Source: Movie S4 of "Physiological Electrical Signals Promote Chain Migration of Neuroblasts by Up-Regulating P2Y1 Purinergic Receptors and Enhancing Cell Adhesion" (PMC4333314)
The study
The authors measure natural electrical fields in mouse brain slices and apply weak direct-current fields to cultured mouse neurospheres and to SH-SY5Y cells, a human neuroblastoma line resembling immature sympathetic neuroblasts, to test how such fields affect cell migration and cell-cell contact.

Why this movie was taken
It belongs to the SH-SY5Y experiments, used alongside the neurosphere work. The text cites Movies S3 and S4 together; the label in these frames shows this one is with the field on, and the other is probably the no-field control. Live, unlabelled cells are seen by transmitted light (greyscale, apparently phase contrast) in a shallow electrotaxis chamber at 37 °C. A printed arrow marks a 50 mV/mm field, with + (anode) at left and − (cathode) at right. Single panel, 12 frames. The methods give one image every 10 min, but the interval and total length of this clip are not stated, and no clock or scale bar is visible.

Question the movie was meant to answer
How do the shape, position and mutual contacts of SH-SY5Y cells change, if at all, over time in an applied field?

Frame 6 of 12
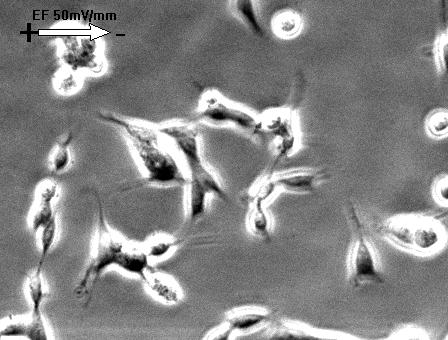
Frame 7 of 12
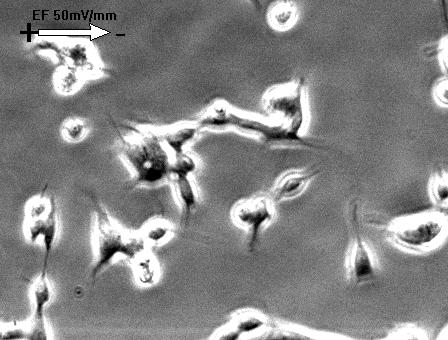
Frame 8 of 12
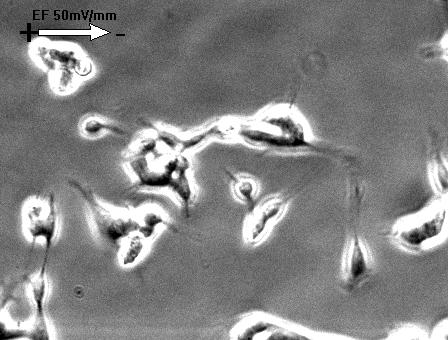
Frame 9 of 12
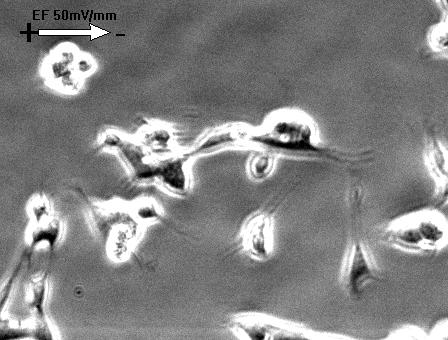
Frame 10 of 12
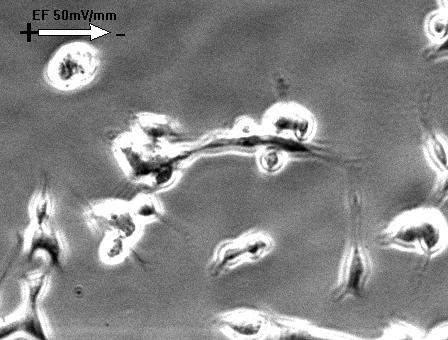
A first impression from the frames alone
A rounded body, probably a soma, steps cathodally along the cell bridge while both ends stay nearly fixed. Seen in frames: a bright rounded bump sits at the chain's anodal shoulder in frame 6. It then lies progressively further toward the cathode in each frame, until by frame 12 a similar body abuts the cathodal clump. From about frame 8 the central cluster and the clump hardly move along the field axis, so the bump shifts relative to both ends and is not simply carried by the whole structure. The dust spot on the chamber also stays fixed, which rules out stage drift. Established knowledge: neuroblasts can migrate along one another in chains, with the soma translocating along a neighbour's process. Inference: this may be chain-like migration on a homotypic bridge lying parallel to the field. The notes describe small cells edging along the chain only in late frames and do not join them into one track. Identity across frames is uncertain: the bump could be a bleb, a contraction bulge, or different bodies in successive frames. The clump could also be pulling it in without any field effect.

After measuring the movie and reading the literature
A round body moves along a cell bridge
In one movie, one small round bright body, already sitting on a cell at the first frame, shifts along one bridge between two cell clumps toward the negative electrode; whether it is carried by the cell below or moves by itself cannot be decided from these images.

The tests that would settle this (nuclear and viability labels, faster frames, field reversal, bridges across the field) cannot be run on these files. What follows is one body, on one bridge, in one movie.

The motion is real. The body's dark core moves 61 px toward the cathode between frames 6 and 12, in 6 of 6 steps, with refinement jitter below 1 px. Between frames 8 and 12 it moves 42 px, while the cluster slips about 6 px toward the anode and the clump's edge advances about 10 px. The dust spot is fixed wherever it was located, 7 of 12 frames.

The history before frame 6 matters. In frame 1 the body is already a bright sphere perched on the dark soma of a cell in the upper bridge. It stays near x 199-203 for four frames, then sets off. Measured under the body, a dark soma is present in frames 6, 7 and 10, beside it in frame 11, and absent in frames 8, 9 and 12. The body stays round with no resolved leading process. I favour a rounded, weakly spread cell carried by a living bridge cell as the bridge shortens toward the clump, at about 45%. The three frames without a visible carrier count against this, and so does frame 7, where most dark mass has already moved ahead. Active travel of a viable cell is about 25%, and the bridge cell's own soma or bleb about 22%.

Controls are thin. In no-field Movie S3 a single round body travels 155 px among crawling cells, which suggests that transport can happen without a field. Its positions were hand-placed, it steps backward twice and jumps 44 px once, and contact is unclear in some frames. In the field movie two other rounded bodies go toward the anode and one, under the bridge, toward the cathode (by eye). The remaining four movies are too low in magnification to test. A field effect is untested: the bridge lies along the field and the larger clump lies the same way.

The source paper shows this movie in Fig. 3a, where the body is visible at 0 h. It reports clustering and cathodal directedness as population values, and says in general terms that mobile cells carry immobile ones and that neuroblasts slide along each other. I found no single-body track there; Figs 1 and 4 were not opened. Homophilic chain migration and cathodal movement of neural precursors are known. What is left is a correctly seen, probably ordinary event of undecided cause.

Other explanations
(a) Active soma translocation of a viable cell along the bridge (first reader): about 25%. For: 6 of 6 one-way steps; 42 px while the ends move 6-10 px; no carrier resolved in 3 of 7 frames. Against: rounded throughout, no leading process resolved, sits on another cell from the start; n=1.
(b) The body is the bridge cell's own rounded soma, bulge or persistent bleb, moving as the cell retracts: about 22%. For: merges with the bridge in frames 8-9. Against: distinct from the dark soma beneath in frames 1-7 and 10.
(c) Different bodies in successive frames: about 6%. Against: steps are below one body diameter, size and core persist; interval is roughly 18 min, so not excluded.
(d) Drift, splice or flow: about 2%. Against: fixed dust; 2 other rounded bodies in this movie move toward the anode (a free one roughly 310 to 282 px, frames 4-7; one on the right arm roughly 345 to 297 px, frames 2-4; by eye), while 1 other, below the bridge, moves toward the cathode.
A field effect on direction is untested in every case: the bridge lies along the field and the larger clump lies the same way.

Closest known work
Nearest: PMC4333314 (source, opened): same movie and culture; cathodal clustering and migration, with general statements on sliding and carrying. Left as new: only one hand-seeded track of one unidentified body on one bridge.
PMC8583928 (opened, keyword passages): review of homophilic chain migration of neuroblasts in the rostral migratory stream; same process as rival (a), but in brain and without an applied field.
PMC3166127 (opened, passages): neural precursors move cathodally in a DC field, crowded ones more slowly; no bridge riding.
PMC6783273 (opened, passages): clustering of cultured cortical neurons with neurite bundles, no field.
PMC4413998 and PMC3367809 (search openings only): cathodal galvanotaxis of neural precursors; model of follow-the-leader chains.
Searches for rounded cells carried by neighbours, soma movement on bridges, and SH-SY5Y in DC fields found no closer match; they cover titles and abstracts only.

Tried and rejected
Disc matched filter to find all round bodies: failed; it caught the target clearly only in frames 1 and 3 and mostly fired on cell halos, so it supports nothing. Connected-component end positions: contaminated by touching cells in frames 6-10; replaced by fixed-window measures. Automatic dust minimum: wrong in frames 1, 2, 4, 5 and 6 because cells entered the window. Minimum-projection kymograph: too cluttered to read. My own first claim that the carrier soma stays beneath the body: narrowed, since it is there in only 3 of 7 measured frames. My first claim that S3 proves riding needs no field: narrowed to one inferred event.

